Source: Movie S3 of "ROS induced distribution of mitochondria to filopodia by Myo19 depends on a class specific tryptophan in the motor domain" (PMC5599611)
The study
Myo19 is an actin-based motor bound to the outer mitochondrial membrane. In cultured human U2OS cells the authors test how oxidative stress affects Myo19 and filopodia (thin actin-based protrusions), and what a mutation in the motor domain does.

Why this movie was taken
It belongs to the live imaging of Myo19 and actin after stimulation with 0.2 mM hydrogen peroxide. Cells express full-length Myo19 tagged with Emerald (green) and the actin marker Ruby-LifeAct (red); overlap looks yellow. Mitochondria have no separate label. It is a single small field at a cell edge, apparently a crop of a larger recording; the caption gives only the movie number, so the match to a specific experiment is inferred. The printed clock runs from 00:00:00 to 01:34:31 (read as h:min:s), 200 frames, about 28 s apart if evenly spaced. Whether zero is the moment of peroxide addition is not stated. The length of the white scale bar is not stated. The green signal may bleach over time.

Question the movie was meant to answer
How do Myo19 and the actin protrusions at the cell edge behave over time after peroxide, and how do their positions relate?

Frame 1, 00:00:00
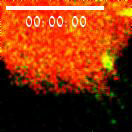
This is the margin of a U2OS cell, where a thin sheet of cytoplasm is supported by an actin network. In such margins, polymerisation at filament barbed ends pushes the membrane outward, and filopodia form where filaments are bundled in parallel with those ends toward the tip. Myo19 is anchored in the outer mitochondrial membrane and, in other work, walks toward barbed ends [PMC5599584], so it could in principle pull a mitochondrion along such a bundle. Mitochondria usually reach the periphery on microtubules, so actin-based transport would matter most at this outer rim. The experiment asks whether peroxide stress sends Myo19 into protrusions, and whether it arrives before, with or after the actin.

At clock zero the edge is a broad, blunt lobe filled with LifeAct, which thins into a ragged fringe with no distinct filopodium. Myo19 is concentrated in a compact patch close to the margin on one flank, and in another farther back on that flank, where the wider recording of this field shows a neighbouring cell touching this one. These are probably mitochondria, though nothing labels them independently. The weaker Myo19 signal through the lobe may be unbound protein or bleed-through. A few faint Myo19 specks lie beyond the edge without clear LifeAct, perhaps in processes too thin to resolve or in material left on the substrate.

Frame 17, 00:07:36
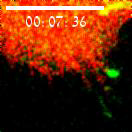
The cell margin is withdrawing while the Myo19-rich body on its flank moves outward, so the two part company. The LifeAct sheet pulls back along its front and flank, probably because contraction or rearward actin flow now exceeds polymerisation. The Myo19 body first stretches into two joined lobes, then draws together by about four to five minutes into one compact, still oval body. It ends just beyond the sheet with almost no LifeAct overlap, having moved about a sixth of the scale bar outward relative to the field. That fits a mitochondrion drawn along sparse actin by its motor, but being pulled by a tethered process is also possible.

Within the first minute faint LifeAct beads already lead from the corner toward the Myo19 specks outside, and by about three to four minutes they are distinct spikes that then change or fade. They could be new filopodia or retraction fibres left by the withdrawing edge. The specks beyond them now line up as a thin strand, so thin processes look likelier than the loose debris I allowed for earlier. Since weak actin is detected so soon, the specks cannot be said to precede it. The Myo19 patch at the contact with the neighbouring cell also extends into view.

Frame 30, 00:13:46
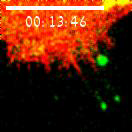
The cell margin keeps withdrawing, and Myo19 is gathering at the far ends of thin processes rooted in it. The distal specks brighten into compact dots, and by about ten minutes a faint beaded line joins one of them to a LifeAct spike. That suggests actin-based processes with Myo19 at or near their tips, as expected if the motor walks toward barbed ends, although small mitochondria or membrane caught there could look the same. One dot stays almost fixed while the edge recedes; the other holds, then slips back toward the cell after about eleven minutes, probably as its process shortens.

The spikes become a more distinct row along the front, but with the edge retreating they could be retraction fibres as well as growing filopodia.

The large Myo19 body rounds up and is carried back beside the margin, so its earlier outward shift was not sustained transport. Probably it remains tethered to the retreating cortex, or is being pulled inward.

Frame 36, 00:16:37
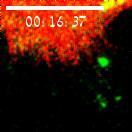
The cell margin goes on withdrawing, but the Myo19 bodies outside it stay where they are, as expected if thin processes stuck to the substrate hold them while the sheet pulls away. Around 14:15, faint LifeAct lines run from two spikes toward the two distal Myo19 dots, the best evidence so far that both sit near the ends of actin-containing processes. These links then become broken and faint. At 16:37 the spikes are blurred into a frayed front, but they were still clear half a minute earlier and the whole LifeAct signal is dimmer in this frame, so focus may explain it as well as disassembly. Static tips and a receding base favour retraction fibres over growing filopodia, at least here.

A second Myo19 spot becomes distinct just cell-ward of the farthest dot and persists. It could be Myo19 moving along the process or a small mitochondrial fragment separating; without a mitochondrial label I cannot tell.

The large Myo19 body barely moves while the sheet leaves it, which weakens my idea that the retreating cortex was pulling it along.

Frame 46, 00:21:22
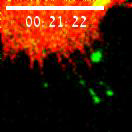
The cell front carries actin-rich spikes again, and they line up with Myo19 already waiting farther out. LifeAct resolves a row of separate spikes as early as 17:06; they come and go from frame to frame, and some later reach past the earlier front. One leads through a broken LifeAct line into a chain of Myo19 beads ending at the paired distal dots, and another points at an isolated dot that has brightened. Actin may be polymerising into existing processes, or thin bundles may simply be easier to detect in sharper frames. Because spikes return within half a minute of the blurred front, the processes had probably not broken up, and their static tips need not mean passive retraction fibres.

The large Myo19 body and distal dots keep nearly constant spacing while shifting together, and the cells across the wider field shift the same way, so this is field drift rather than motor transport. The inner dot of the pair lengthens toward its partner and a new bead appears cell-ward, consistent with Myo19 spreading along a shared process, although its direction of travel is unclear.

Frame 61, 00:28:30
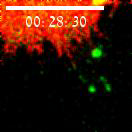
The outer process draws in quickly while the cell margin keeps rebuilding its actin spikes. By 22:48 the paired distal Myo19 dots have merged close to where the inner one sat, and the single dot then holds an almost constant distance from the large body. The outer dot has therefore gone cell-ward, the opposite of barbed-end walking, which weakens my idea that Myo19 was spreading along this process. Shortening of the process tip or rejoining of two organelle fragments is likelier. On the neighbouring process, the cell-ward bead strengthens after about 25:39 and extends toward its distal dot, so Myo19 is redistributing there too, in a direction I cannot tell.

LifeAct spikes are short by about 24–26 minutes, yet two are long at 26:36, one of them running toward the Myo19 beads that lead to the merged dot. They shorten within half a minute, and one is long again at 27:33, pointing at an isolated Myo19 dot. A minute later that spike is gone and the dot is faint and nearer the cell. Such reversals suggest dynamic actin, not purely passive retraction fibres, although changes this fast could also come from focus. The sheet behind them ends further withdrawn and notched.

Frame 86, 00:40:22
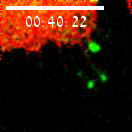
The cell front is exchanging its separate spikes for a smoother, filled-in margin, while Myo19 stays in the processes outside it. LifeAct spikes persist to about 36:34, then are mostly lost by 38:28. By 40:22 the sheet has filled its notches and lies almost against the large Myo19 body. Either the spikes withdrew or the sheet spread between them, perhaps as actin shifted from bundles to a branched network. I see no sustained retreat here, unlike the earlier phase.

Since the dots outlast the spikes, Myo19 does not need strong LifeAct spikes to remain there. The merged dot holds its spacing from the large body, but the neighbouring dot steps cell-ward between about 32 and 34 minutes and then stays, again opposite to barbed-end walking and probably reflecting process shortening. At 40:22 a fine Myo19 line runs from it toward the margin beside the large body, where weak LifeAct joins in. This supports a continuous, actin-poor process, probably one still attached to the cell.

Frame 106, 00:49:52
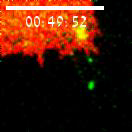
The cell is spreading again over ground it had given up, and it takes the large Myo19 body back in. LifeAct reaches the body by about 43:42. The body then elongates and, mostly after 46:33, moves inward until it lies well behind the front. The merged distal dot hardly moves, so this is real displacement, not field drift, and it shows the body was still connected to the cell. Advancing membrane alone cannot explain inward movement; rearward actin flow, contraction or microtubule transport are candidates. The strong LifeAct overlap may only mean that actin now surrounds the body.

The neighbouring Myo19 dot stretches, dims and shifts cell-ward, ending as a small dot just outside the margin. It probably follows a shortening process, again opposite to barbed-end walking. The merged dot stays put without clear LifeAct, so it may be adherent or detached.

From about 46:33 a new LifeAct spike lengthens along the front with no resolved Myo19 at its tip, so visible Myo19 accumulation does not seem necessary for a protrusion to form.

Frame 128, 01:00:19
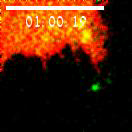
The Myo19 body that the cell took back in now comes apart into two. It is stretched at 49:52, shows two joined spots by 51:18 and has two separate ones by 52:15, which then persist. Two mitochondria that had lain together, or division of one, would both look like this. I go on calling the spot nearer the front the large body.

The margin reshapes unevenly: the flank corner spreads outward while the front beside it sinks into concave arches between persistent actin spikes. Such arches suggest contraction between anchored points, so some spikes may be retained by adhesion rather than pushed out. The spike that was growing earlier thins by 01:00:19, still without resolved Myo19 at its tip.

At the corner, the small Myo19 dot meets the margin by 51:46 and overlaps LifeAct at 53:12, then can no longer be singled out; it was probably taken back into the cell. Faint LifeAct strands reach out from this corner intermittently from about 53 minutes, before a compact dot is resolved beyond it. At 58:25 a weak new Myo19 dot appears at the end of such a strand, and around 59 minutes LifeAct runs most of the way to it. Outward delivery is possible, but I cannot trace the dot's origin. The large body and merged dot keep their spacing.

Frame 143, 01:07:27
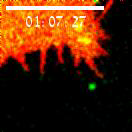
The cell has switched back to building actin spikes, now along the front and around the flank corner. At first the sheet fills part of the arch beside the corner. By 01:06:30 separate LifeAct spikes radiate from it, and by 01:07:27 they are thicker and stronger along the front. Several tips lie beyond the earlier edge, so retraction alone cannot explain them; polymerisation and bundling probably contribute. Slight withdrawal of the sheet between spikes exaggerates their length. A longer LifeAct process seen from about 01:04:36 farther up the flank is not one of this cell's spikes: the wider recording shows it rooted in the margin that joins the neighbouring cell, with its other end touching this flank.

The new spikes have no compact Myo19 dot at their tips, which again suggests that resolved Myo19 accumulation is not needed for protrusion. The corner spike reaches toward the weak distal dot, which nearly fades as it arrives; retraction, focus or bleaching could explain that. The merged dot stays outside, without clear LifeAct.

Inside the corner, the large Myo19 body shifts slightly toward the front and away from its partner spot, and ends elongated roughly along the front rather than entering a spike. Sheet flow or local reshaping is as plausible as motor transport.

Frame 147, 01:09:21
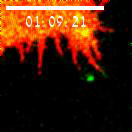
The cell is still extending actin bundles, and one now reaches Myo19 that was already waiting outside. The large Myo19 body and merged dot shift together with nearly constant spacing, and the whole field moves with them, so most of the front's apparent withdrawal is drift. Against that reference, the long central spike and the corner spike lengthen while the sheet between them hardly moves. Polymerisation and bundling at their tips are therefore likelier than exposure by retreat, and a spike from this cell's flank extends too.

The weak distal Myo19 dot persists, contrary to my suggestion that it was nearly lost, and by 01:09:21 the corner spike's LifeAct fades into it. Faint LifeAct had already run toward this dot about ten minutes before, so the strong bundle probably grows along an existing thin process rather than into empty space; Myo19 here precedes the strong bundle, not necessarily all actin. The central spike lengthens without a comparable Myo19 dot.

A short new spike appears at 01:08:52, while neighbouring spikes change angle, suggesting that they pivot rather than adhere along their whole length. The merged dot remains without clear LifeAct.

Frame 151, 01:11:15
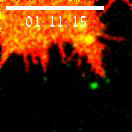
The cell is reorganising its actin bundles, and Myo19 now appears at the tip of the central spike. The large body and merged dot shift together, so I use them as a drift reference. From 01:09:49 the central LifeAct spike carries a small overlapping Myo19 spot at its tip. By 01:11:15 LifeAct has shortened, leaving the spot near the former end. The spot became clear only after the spike had lengthened, so it may have been delivered late along the bundle, though I cannot see its route.

At the corner, two spikes converge and become one broad wedge, probably by lateral zippering or by sheet filling between them. LifeAct overlaps the waiting Myo19 dot around 01:10:18–01:10:46, then ends just short of it; drift between sequential exposures could exaggerate this gap. Nearby, one spike breaks up and two others bridge into a V, while the flank spike lengthens. Neighbouring bundles are thus regulated locally, not extending in unison.

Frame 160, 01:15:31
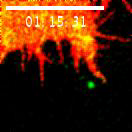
The cell closes the gap between its corner actin bundle and the Myo19 waiting ahead of it. Measured against the nearly fixed merged dot, the weak distal dot barely moves while the LifeAct tip advances to overlap it from about 01:12:12 onward, ending as a mixed tip. Myo19 thus precedes strong actin here, fitting growth along an existing thin process. The broad wedge narrows into one bent spike, so sheet filling was at least partly reversible.

The central spike first reaches its earlier Myo19 spot, shortens, then extends past that position. Faint Myo19 near its tip at 01:15:03 suggests it may track the growing end, but the signal is intermittent. The V-shaped bridge breaks, leaving one arm free with a weak Myo19 spot just beyond it; short new spikes also appear along the flank.

Late on, Myo19 stretches from the large body toward the corner spike's base. This could be a mitochondrion elongating into the bundle, by motor pulling or flow, but it does not yet connect with the tip.

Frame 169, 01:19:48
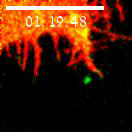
The cell now keeps Myo19 at the end of one established protrusion while remodelling the bundles around it. The merged dot and corner spike shift together, mostly drift, so the spike has barely changed length. Myo19 stays in its tip throughout, prominent at 01:17:54 and spread along the terminal segment by 01:19:48. Local retention, by motor binding or by a trapped mitochondrial fragment, explains this better than fresh delivery. The Myo19 reaching from the large body never becomes continuous with the tip, so my suggestion of a mitochondrion entering the bundle gains no support.

The neighbouring spike links to the corner spike by 01:16:57, then swings away, leaving an open triangle, perhaps through side-to-side crosslinking plus sheet withdrawal. The central spike absorbs or loses its side arm and its LifeAct shortens late, leaving faint Myo19 beyond. Meanwhile a stub on its side away from the corner grows into a thick spike without resolved tip Myo19: growth and retraction coexist along one margin. From about 01:16:57 filopodia rooted where the neighbouring cell joins also grow into view and approach this cell's flank processes.

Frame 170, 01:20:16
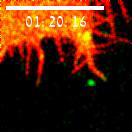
The cell re-extends actin into the central protrusion, up to Myo19 left beyond its tip. The merged dot, corner spike and large body shift together, so that movement is mostly field drift. Allowing for it, the faint Myo19 ahead of the central spike has hardly moved, while LifeAct has advanced within one 28-second interval to overlap it. That fits regrowth inside a process that outlasted the actin's shortening, with Myo19 held at its end, though refocusing could restore a thin bundle too. A Myo19-rich patch also appears partway along the shaft. It could be cargo on the bundle, but one frame gives no direction.

The spike between the central protrusion and the corner thins and breaks, leaving an isolated LifeAct spot near its former end, probably through local disassembly or loss of focus. The newly thickened spike on the other side of the central protrusion stays continuous. The corner spike keeps its length and Myo19 tip, and the triangle beside it stays open, so these bundles remain individually regulated.

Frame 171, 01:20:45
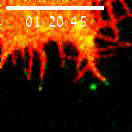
The cell loses actin from the end of its central protrusion again, and Myo19 stays behind at the tip. The merged dot, large body and this tip all shift by similar amounts, so the tip has hardly moved relative to them. LifeAct has drawn back along the shaft, leaving a compact spot of Myo19 with some LifeAct, joined to it only by a faint strand. Repeated shortening and regrowth behind a fixed end suggests an attached membrane process whose core bundle turns over, with Myo19 or a small organelle trapped at its end. Thinning out of focus could look similar. The Myo19 patch I noted on the shaft does not persist, so it gives no support for cargo transport.

At the corner spike, Myo19 now sits just beyond the LifeAct end, although drift between exposures could create that small gap. Its side arm lengthens beyond the shared drift without clear tip Myo19, and the broken neighbouring spike is partly filled in again. Actin is therefore still being added locally while it is lost nearby.

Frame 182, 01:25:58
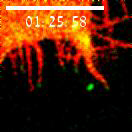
The cell lengthens two protrusions, one carrying Myo19 at its end and one mostly without it. Its corner side arm first swings until, at 01:21:13, its LifeAct tip lies right against the merged Myo19 dot, which does not move. Half a minute later the arm lies between that dot and the corner spike, and by 01:22:39 it is gone as a separate bundle, probably by zippering, though retraction is possible. Contact with actin alone therefore did not mobilise the dot.

Measured against the merged dot and large body, which drift together, the corner spike then extends past its former end. LifeAct leads the spike's Myo19 slightly around 01:24:04–01:25:01, but by 01:25:58 Myo19 is again at the end. Myo19 has thus kept pace with the growing tip, as expected for a barbed-end motor, although carriage with the tip membrane could do the same.

LifeAct refills the central process by 01:22:39, and its end later draws in slightly, still with Myo19. The spike beside it grows past that end, with mixed tip signal only briefly around 01:23:36. Weak Myo19 also lies just beyond several short spikes. The large body stays at the corner spike's base, so no bulk transfer is visible. Along the flank, processes from this cell meet and cross filopodia coming from the neighbouring cell's margin, forming a mesh between the two cells.

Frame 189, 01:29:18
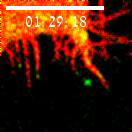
The cell keeps adding actin to the corner protrusion, but Myo19 no longer keeps pace with its end. Measured against the merged dot and large body, which drift together, the LifeAct tip extends further. Mixed Myo19 signal is last clear at the tip around 01:27:24 and only weak up to 01:28:21. From 01:28:49 the end is almost LifeAct alone, and the main Myo19 patch sits behind it, nearly fixed relative to the merged dot. This qualifies my view that Myo19 tracked the growing tip: retention is intermittent, perhaps because the motor or a small organelle detaches or stalls as polymerisation runs ahead, although weak tip signal could have bleached or defocused.

The central process does the opposite, shortening beyond the drift with Myo19 still at its end, so membrane retraction probably carries it cell-ward. A short spike between them lengthens toward weak Myo19 just ahead. This cell's flank processes briefly form a ladder with crossing filopodia. The inner rung descends from the margin of the neighbouring cell, and the fainter outer rung has largely gone by 01:29:18, so these contacts between cells are reversible.

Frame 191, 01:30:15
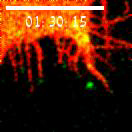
The cell mostly keeps its protrusions at their current length, and Myo19 is again detectable at the corner spike's tip. Measured against the merged dot and large body, which drift together, this spike extends only slightly. Mixed signal returns at its end by 01:29:46, and a faint Myo19 spot lies just beyond LifeAct at 01:30:15. The loss I reported was therefore brief, or the signal had dipped below detection. The patch along the shaft weakens, but no route from it to the tip is visible.

Faint Myo19 now sits just past LifeAct at several tips, including the central process, where actin had filled to the end one frame earlier. Such synchrony suggests drift between sequential exposures rather than simultaneous actin loss; the Myo19 there barely moves relative to the merged dot.

Actin turnover remains local: the outermost front spike lengthens without resolved tip Myo19, while its longer neighbour breaks near its end. Short spikes beside the corner bridge into a mesh, and the filopodium descending from the neighbouring cell's margin still crosses this cell's flank processes.

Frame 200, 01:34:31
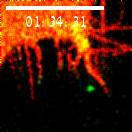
The cell ends the recording still turning over its protrusions, with Myo19 held at some ends but not others. The merged dot and large body drift together. Against them, the corner spike does not advance and swings slightly inward. Its tip Myo19 comes and goes, clearest just beyond LifeAct at 01:31:40, and patches on its outer shaft fade by the end without a traceable path. The central process shortens a little with Myo19 still at its end, so the retracting process probably carries it cell-ward.

The broken long front spike becomes continuous and lengthens without resolved tip Myo19, while its outer neighbour disintegrates into fragments. The filopodium from the neighbouring cell's margin grows across this cell's lower flank process around 01:31:40, then shortens again; two of this cell's flank processes end up converging, perhaps by zippering.

Overall, Myo19 sometimes waits ahead of strong actin and sometimes travels with it, but visible tip accumulation is not required for extension. Without an untreated comparison, this movie cannot attribute these dynamics to peroxide.

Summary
Actin polymerisation and bundling extend this cell margin, while retraction and adhesion reshape it. Myo19, an outer mitochondrial membrane motor, marks probable mitochondria and dots in thin processes.

From 0 to about 17 minutes the sheet withdrew, leaving a large Myo19 body and distal dots outside. Short actin spikes came and went from the first minutes to about 37 minutes, and two distal dots merged by 22:48. The margin then smoothed and spread, and by 49:52 it had taken the large body back in, where it separated into two by 52:15. From about 01:06 the cell built long, separate spikes. The corner spike reached a waiting Myo19 dot, overlapping it at 01:10:18 and steadily from about 01:12:12, and the central spike gained tip Myo19 from 01:09:49. Central actin shortened and regrew behind a nearly fixed tip around 01:20. The corner spike lengthened until about 01:29, then stalled. By the end, flank processes were crossing filopodia from a neighbouring cell, and front spikes were still growing and breaking up. In the wider recording of this field, thin LifeAct protrusions changed little until about 40 minutes and then increased about fourfold over both cells, so the late spikes are not a local event.

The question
Partly answered. Myo19 can lie ahead of strong actin (01:09:21), sit at a spike's end (01:20:16), keep pace with growth (01:22:39–01:25:58) or lag behind it (01:28:49–01:29:18). Waiting ahead does not mean arriving before all actin: a faint LifeAct strand already ran toward the corner dot around 59 minutes to 01:01. Some protrusions extended without resolved tip Myo19, as the long front spike shows at 01:34:31, so visible accumulation is not required for extension. These positions fit a barbed-end motor, but no dot was traced from the cell body to a tip, and several moved cell-ward. A missing route is weak evidence against transport, because Myo19-bearing mitochondrial vesicles moved at about 56 nm/s in runs of about 0.4 µm in other work [PMC9065997], brief beside the 28 s between frames. The movie cannot attribute any of this to peroxide, because the time of addition is unknown and there is no untreated or motor-mutant comparison.

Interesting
1. A compact Myo19 dot stayed outside for over an hour, usually without clear LifeAct, while the cell reabsorbed the large body. Even when an actin spike touched it at 01:21:13 it did not move. It could be a mitochondrial fragment in a thin adherent process, or shed by the cell. Its persistence is clear; its identity is not. Membrane and mitochondrial matrix labels, followed by correlative electron microscopy, would test this.

2. Central actin shortened and regrew behind an almost stationary Myo19 tip (01:19:48–01:22:39). The membrane process may outlast its core bundle and serve as a template for regrowth. Confidence is moderate, since focus could mimic it. Faster volumetric imaging with a membrane marker, and photobleaching of actin, would test it.

3. Filopodia from two neighbouring cells met, crossed and separated along the flank, from about 01:17 onward. They may be exploring contacts between the cells. That they come from two margins is clear in the wider recording; adhesion between them is uncertain. Different actin labels in the two cells, with a cadherin marker, would test it.

